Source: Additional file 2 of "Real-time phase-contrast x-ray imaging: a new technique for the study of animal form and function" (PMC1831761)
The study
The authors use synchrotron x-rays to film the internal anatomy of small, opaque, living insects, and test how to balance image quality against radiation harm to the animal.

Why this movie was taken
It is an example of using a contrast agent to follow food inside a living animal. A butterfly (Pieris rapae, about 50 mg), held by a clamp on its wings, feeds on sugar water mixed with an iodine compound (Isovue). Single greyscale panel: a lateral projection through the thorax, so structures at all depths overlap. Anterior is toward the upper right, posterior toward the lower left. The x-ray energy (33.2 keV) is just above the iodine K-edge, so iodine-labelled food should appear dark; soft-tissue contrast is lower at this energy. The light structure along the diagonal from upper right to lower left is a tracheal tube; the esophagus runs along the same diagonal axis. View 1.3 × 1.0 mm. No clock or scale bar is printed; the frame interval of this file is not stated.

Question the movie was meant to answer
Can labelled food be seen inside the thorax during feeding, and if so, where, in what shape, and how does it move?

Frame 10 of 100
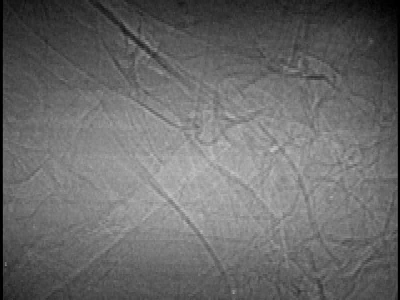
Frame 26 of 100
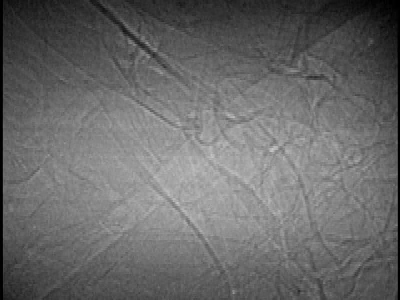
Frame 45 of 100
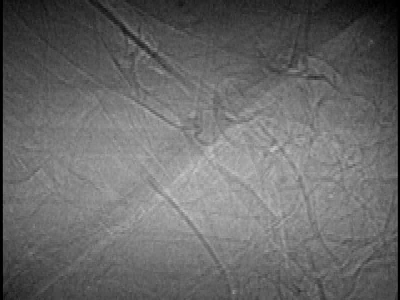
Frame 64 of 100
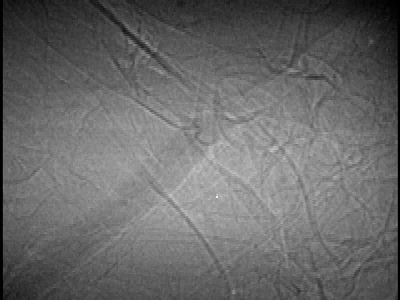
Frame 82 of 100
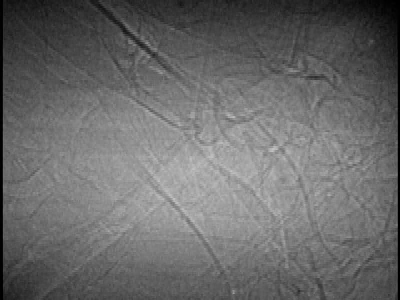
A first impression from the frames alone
The esophagus seems to open and close from one side: the tracheal-side wall opens last and closes first. Seen: in the kymograph the side away from the trachea darkens at about frames 38-40 and stays dark to about 69-70. The boundary on the tracheal side moves out gradually to about frames 48-50, holds, then retreats from about frame 64-65, giving a dome. Geometry: the sampled line crosses the tube obliquely and its tracheal-side end lies further downstream. A square front moving toward the abdomen would therefore arrive late there, but a square rear would also leave late there, and the opposite is seen. The contact sheets agree: the retreating shadow in frames 68-74 lies more against the wall away from the trachea. Inference: the lumen may be anchored or stiffer on one side, with a mobile wall swinging toward the trachea, or an asymmetric muscle layer or neighbouring flight muscle may press it shut from one side. The notes describe a symmetric, straight-sided parcel with a tapering tail and do not explain this.

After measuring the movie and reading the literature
Butterfly gullet opens unevenly but closes evenly
In the one swallow filmed (one butterfly, one side view), one wall of the gullet reaches its full position almost at once while the opposite wall, beside an air tube, takes up to about a third of a second longer, yet both walls close together.

First, what failed or could not be tested. The reader said the tracheal-side wall opens last and closes first. It does not close first: at 9 of 10 levels along the upstream tube both walls close within one frame of each other, and on the reader's own line both shrink together over frames 66-71 once static background is divided out. The opposite wall's retreat was simply faint in the raw picture. Repetition cannot be tested: there is one bolus, in one animal, from one angle, and two other movies show nothing comparable. The cause needs a second view or sections, which do not exist here.

What holds is uneven opening. I divided each frame by label-free frames, fitted the curved gut axis and sampled across it. When the labelled food arrives, the wall away from the trachea reaches nearly its final position within a few frames. The tracheal-side wall moves out gradually. Its lag is at least 3 frames at 10 of 10 upstream levels under the main setting, and 7-10 of 10 across nine settings; over the middle of the view it is 4-12 frames under all of them. Upstream the lag is small and depends on setting; downstream it fades or reverses. A symmetric synthetic parcel with real noise gave no such lag in the same stretch, and half-maximum edges agreed. Front motion of about 14 px (45 micrometres) per frame and the authors' 1.5 mm/s fit 30 frames per second, so the longest lags are about 0.3-0.4 s (inferred).

Why is open. Passive filling, with one side yielding first, fits the still away wall and the moving tracheal wall. A dark line visible before the iodine shifts towards the trachea and back, so tissue moves and not only label, but it follows only part of the wall's motion and drifts beforehand. A bent tube that straightens while it widens fits almost as well: the bend of the mid-line flattens between frames 42 and 54, one level's away wall moves inward, and the away wall moves outward downstream. Twisting out of the plane remains possible. An anchored hinge and a one-sided squeezing muscle lose their support, because closing is even and the closed line lies near mid-tube at the middle levels.

The source paper reports a collapsed tube and a bolus tapered at both ends, without comparing walls. What is left as new is that the front taper is one-sided in this bolus. I found no later report. Interest is modest.

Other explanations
1. Sideways shift or straightening of a slightly S-bent tube while it widens, about 35%. FOR: the mid-line at T=200-240 moves from -4 to -6 px (frame 42) to about -1 (frame 54), so its bend flattens; at T=180 the away wall moves 2 px inward, which is shift, not only one-sided widening; at T=280-340 the away wall moves outward 2-5 px. AGAINST: at T=140-240 shift and half-width gain must nearly cancel at the away wall (e.g. 2.6/2.6, 3.4/3.4, 5.0/4.2, 3.8/3.9 px). A single projection cannot separate this from the favoured reading: the needed second view does not exist.
2. Flattened lumen twisting or opening out of plane, about 12%. FOR: depth unknown, early absorbance lower. AGAINST: sharp moving edge. Not testable here.
3. Trachea or neighbour making room, about 5%. FOR: trachea shifts outward at frames 44-52. AGAINST: wall motion starts at frames 36-41; the same tracheal shifts occur near frames 12 and 74 without opening.
4. Oblique sampling, threshold or noise, about 3% for opening. AGAINST: perpendicular lines, half-maximum edges, nine settings and symmetric synthetic controls. Low raw contrast does explain the claimed early tracheal closure.

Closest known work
Nearest: PMC1831761 (opened): same movie; it reports collapse before the bolus, taper at both ends and speed. Left as new: the front taper is one-sided over T=60-240, the rear is not. Others opened at search terms only: PMC11597405 (butterfly and moth buccal pump, esophagus opens to swallow; no thoracic wall motion in those passages); PMC5529602 (lepidopteran pump model, esophagus as outlet); PMC5861067 (mosquito x-ray pumping; esophagus size hard to measure); PMC4900654 (Manduca gut MRI, development). PMC8786162 abstract only: human esophagus, distension then contraction. Nine searches; paywalled anatomy not checked.

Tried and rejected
'Tracheal side closes first' rejected. Trachea as driver rejected on timing. Straight-axis kymographs replaced by perpendicular ones. First registration script failed, rerun. The 85%-of-excursion measure depends on the chosen zero, so it was repeated with a zero-free criterion, which shrinks the lag at T=60-100 and somewhat elsewhere at loose tolerance. T>=320 not used: label enters from the posterior end at about frames 28-42 before the front arrives. Internal-line tracking at T=100 and 190 not trusted.

